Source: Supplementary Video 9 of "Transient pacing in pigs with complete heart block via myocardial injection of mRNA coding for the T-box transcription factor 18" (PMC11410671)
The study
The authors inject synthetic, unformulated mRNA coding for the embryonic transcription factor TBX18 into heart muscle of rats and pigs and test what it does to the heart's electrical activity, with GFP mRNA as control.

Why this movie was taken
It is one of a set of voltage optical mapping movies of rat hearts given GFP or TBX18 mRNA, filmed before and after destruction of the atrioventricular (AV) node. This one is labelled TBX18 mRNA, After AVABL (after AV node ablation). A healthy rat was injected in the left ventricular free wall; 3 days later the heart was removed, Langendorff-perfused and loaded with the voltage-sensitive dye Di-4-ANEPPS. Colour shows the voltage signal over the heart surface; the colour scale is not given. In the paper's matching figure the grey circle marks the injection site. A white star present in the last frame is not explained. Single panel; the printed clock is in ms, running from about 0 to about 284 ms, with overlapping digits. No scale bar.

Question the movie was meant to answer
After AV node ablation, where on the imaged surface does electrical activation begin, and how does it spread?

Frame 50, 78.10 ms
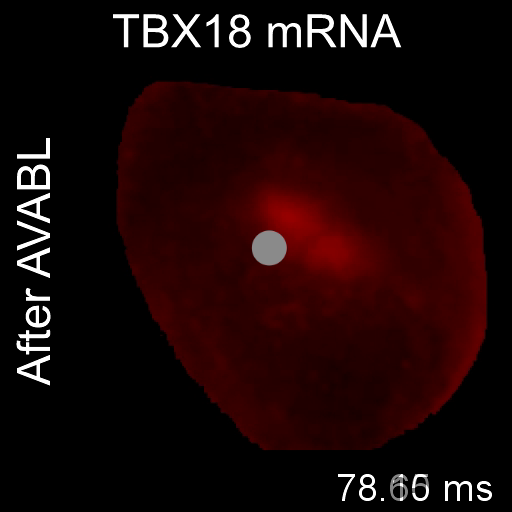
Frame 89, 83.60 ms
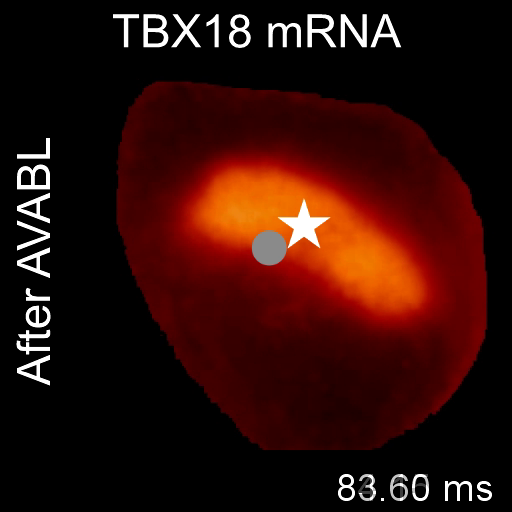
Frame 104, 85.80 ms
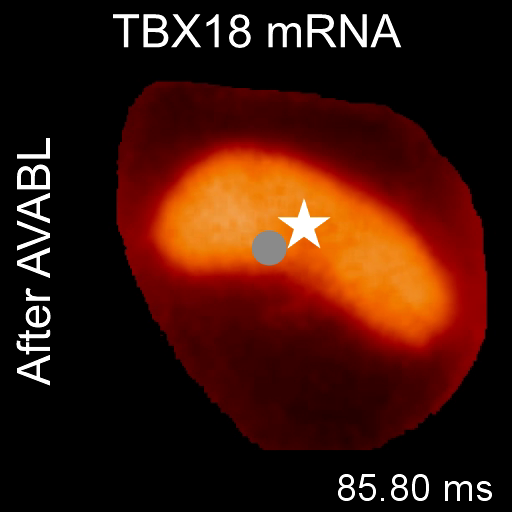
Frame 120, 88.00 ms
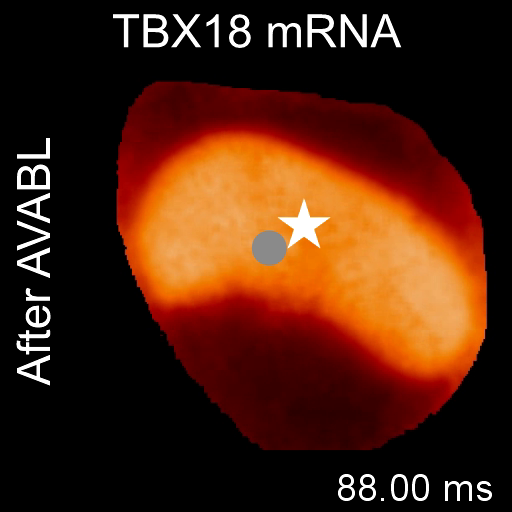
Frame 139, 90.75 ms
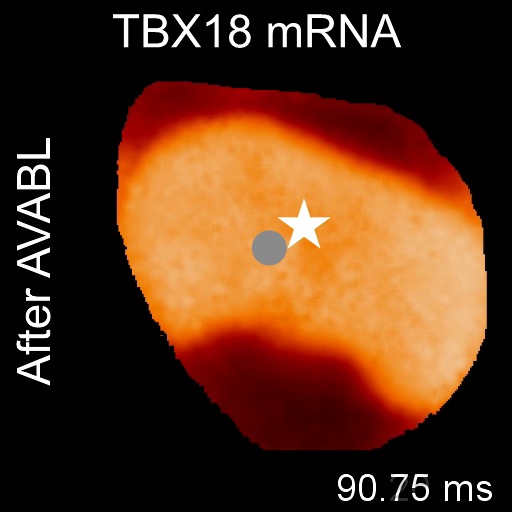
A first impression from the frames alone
The focus has a weak centre and two strong flanking lobes, like a poorly coupled source with two exits. Seen: the beat begins as two separate peaks beside the injection circle. The muscle between them, where the star is placed, stays weaker until the lobes merge. By about 83-86 ms both lobes are strong, and the saddle is still weaker at 88 ms. A simple surface point source should be strongest and most advanced at its centre. Established: the sinoatrial node drives its surroundings through a few preferential exits, and weak coupling with low sodium current helps a small source drive a large sink. Inference: a small TBX18-converted cluster with slow upstrokes could leave a weak centre and excite stronger working muscle at two ends along the fibres. A deeper source surfacing twice, injection injury in the middle, or two Purkinje-muscle exits would look the same. The printed times suggest samples about 0.55 ms apart, so the 1-2 ms lag between peaks rests on only a few samples.

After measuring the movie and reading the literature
Paced heartbeat starts as two neighbouring bright spots
In the one recorded beat (1 of 1) from one TBX18-mRNA rat heart after AV-node destruction, the surface lights up within about 1 ms as two spots beside the injection mark with slower-rising muscle between and below them, but the movie cannot show whether this is a pacemaker with two exits, altered tissue, or one deeper source surfacing twice.

After the AV node was destroyed, this TBX18-injected heart began its beat beside the injection mark. The first reader saw two bright lobes with a weaker middle and proposed a sinus-node-like source with two exits. The evidence is one beat in one heart, and the tests that would name the cause (pacing a GFP heart at that spot, raw beats, transmural recording, histology) cannot be run here.

The two lobes are real. After removing the resting signal, the saddle holds about three quarters of the lobe signal from 78.1 to 80.85 ms, far above noise, with other decodings and smoothing too. The same test on three control first beats gives 0.94 or more once the signal is clear, against 0.72-0.78 here. Near noise level the controls fail too, so the earliest split is insecure. The controls are apical foci.

Several details go against the reading. The start is unequal: one leading lobe with a shoulder, the second clear about 1 ms later, and the foot of the signal at the centre is not late. The star covers the saddle from frame 69. The slow tissue is a one-sided patch on the apical side, rising in about 10 ms instead of 7-8 ms, yet reaching nearly full height.

In sinus rhythm of the same heart, nothing around the site rises more slowly than 5.1 ms, even allowing for a shift between recordings. The slowing therefore depends on how the beat arrives, or arose later; this also counts against my preferred explanation. A faint dark line crosses the saddle at rest, but amplitude loss is too small to explain the dip.

In a generic, unfitted wall model a single point source gave no early dip; an inert superficial spot over a source, or two sources, did. I favour local structure at the injection site (about 40%), ahead of two real sources or exits (25%), a weakly coupled TBX18 core (18%) and ordinary optics and anisotropy (14%). The lead is small.

The paper plots one early oval with crowded isochrones on its apical edge and discusses slow conduction and decoupling, not lobes or exits. Its Figs 3 and 5 and Extended Data Figs 3 and 4 add clustered transfection, rates and missing Gja1, but no map. Papers on optical upstrokes explain slow rises. My searches found no two-lobed TBX18 focus. What remains new is a described pattern; its mechanism is untested.

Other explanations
1. Two sources or exits (two transfected clusters, or two Purkinje-muscle junctions): about 25%. FOR: the model's positive control dips (0.33 at onset); Fig. 6a shows several separate GFP patches, and Figs 3b,e show clusters or a strand of transfected cells, in other hearts. AGAINST: unequal start with a shoulder; two points alone leave the apical slow patch unexplained, and their model dip fills quickly (0.93 by 2.5 ms) while the movie's does not.
2. TBX18-converted, weakly coupled source with two exits (first reader): about 18%. FOR: Gja1 transcript absent in TBX18-GFP cells and slow phase-4 potentials near the site; slow upstroke appears only when the beat starts here. AGAINST: one-sided patch; foot at the centre is not delayed; a single weak/slow-core model run gave no early dip; no stain of this heart.
3. Optics and anisotropy of one ordinary ectopic focus: about 14%. FOR: slow patch absent in sinus, as direction-dependent optical upstrokes predict (PMC6798176, PMC4400155); the whole heart rises more slowly here (median 6.5 against 4.2 ms). AGAINST: three single-source model runs gave no early dip, but the model is generic.
4. Suture or vessel shadow, or display artefact, alone: about 3%. FOR: a faint dark line crosses the saddle at rest. AGAINST: amplitude loss in sinus at the axis mid-point is at most about 8%, against a dip of about 25%.

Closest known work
Nearest, PMC11410671 (opened): the source paper; same preparation mapped as one early oval, with slow conduction and a decoupling idea. Left as new: only the two-lobed early signal and the one-sided slow-upstroke patch, in one beat.
PMC6798176 (opened): mouse epicardial point pacing; oval spread and direction-dependent optical upstroke. No two early lobes in the passages read.
PMC4400155 (opened): optical upstroke split into depth and lateral-scatter parts; explains slow upstrokes, not lobes.
PMC6864514 (opened): TBX18 spheroids, low Cx43, slow conduction, discusses SAN exits; culture, not a heart.
PMC7957598 (opened): Purkinje-muscle junctions and mouse epicardial breakthrough sites; sinus activation.
PMC13318123 (opened by keyword): AAV-TBX18 in rodents, fibrosis and no pacemaker function; no optical map found with those words.
Not opened, search openings only: PMC4247694 (one outflow-tract focus with two breakouts, patient); PMC5584965 and PMC10760897 (SAN exit models).

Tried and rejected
- Colour-scale artefact: rejected; two decodings and four smoothing widths keep the dip.
- Suture or vessel shadow as the whole cause: rejected; amplitude loss too small.
- Fixed dead tissue: not supported; no slow upstroke near the site in sinus. My earlier same-coordinate comparison assumed the heart had not moved; it had, by about 15 and 6 px. After shifting, one point, (300,256), falls on the drawn circle and is discarded.
- Earlier claim that controls look single by eye: replaced by the lobe test, first beats only.
- Pre-beat drift as a pacemaker ramp: not usable; a remote point drifts as much (0.083) as the lobes (0.07-0.09).
- First simulation used a faulty dip measure, disregarded. In the rerun single-source models fall slightly below 1 only late, near 15 ms; the weak/slow-core run was negative but stimulated inside its core, so it is a weak test.
- Late highpass image contaminated by the star, unused.

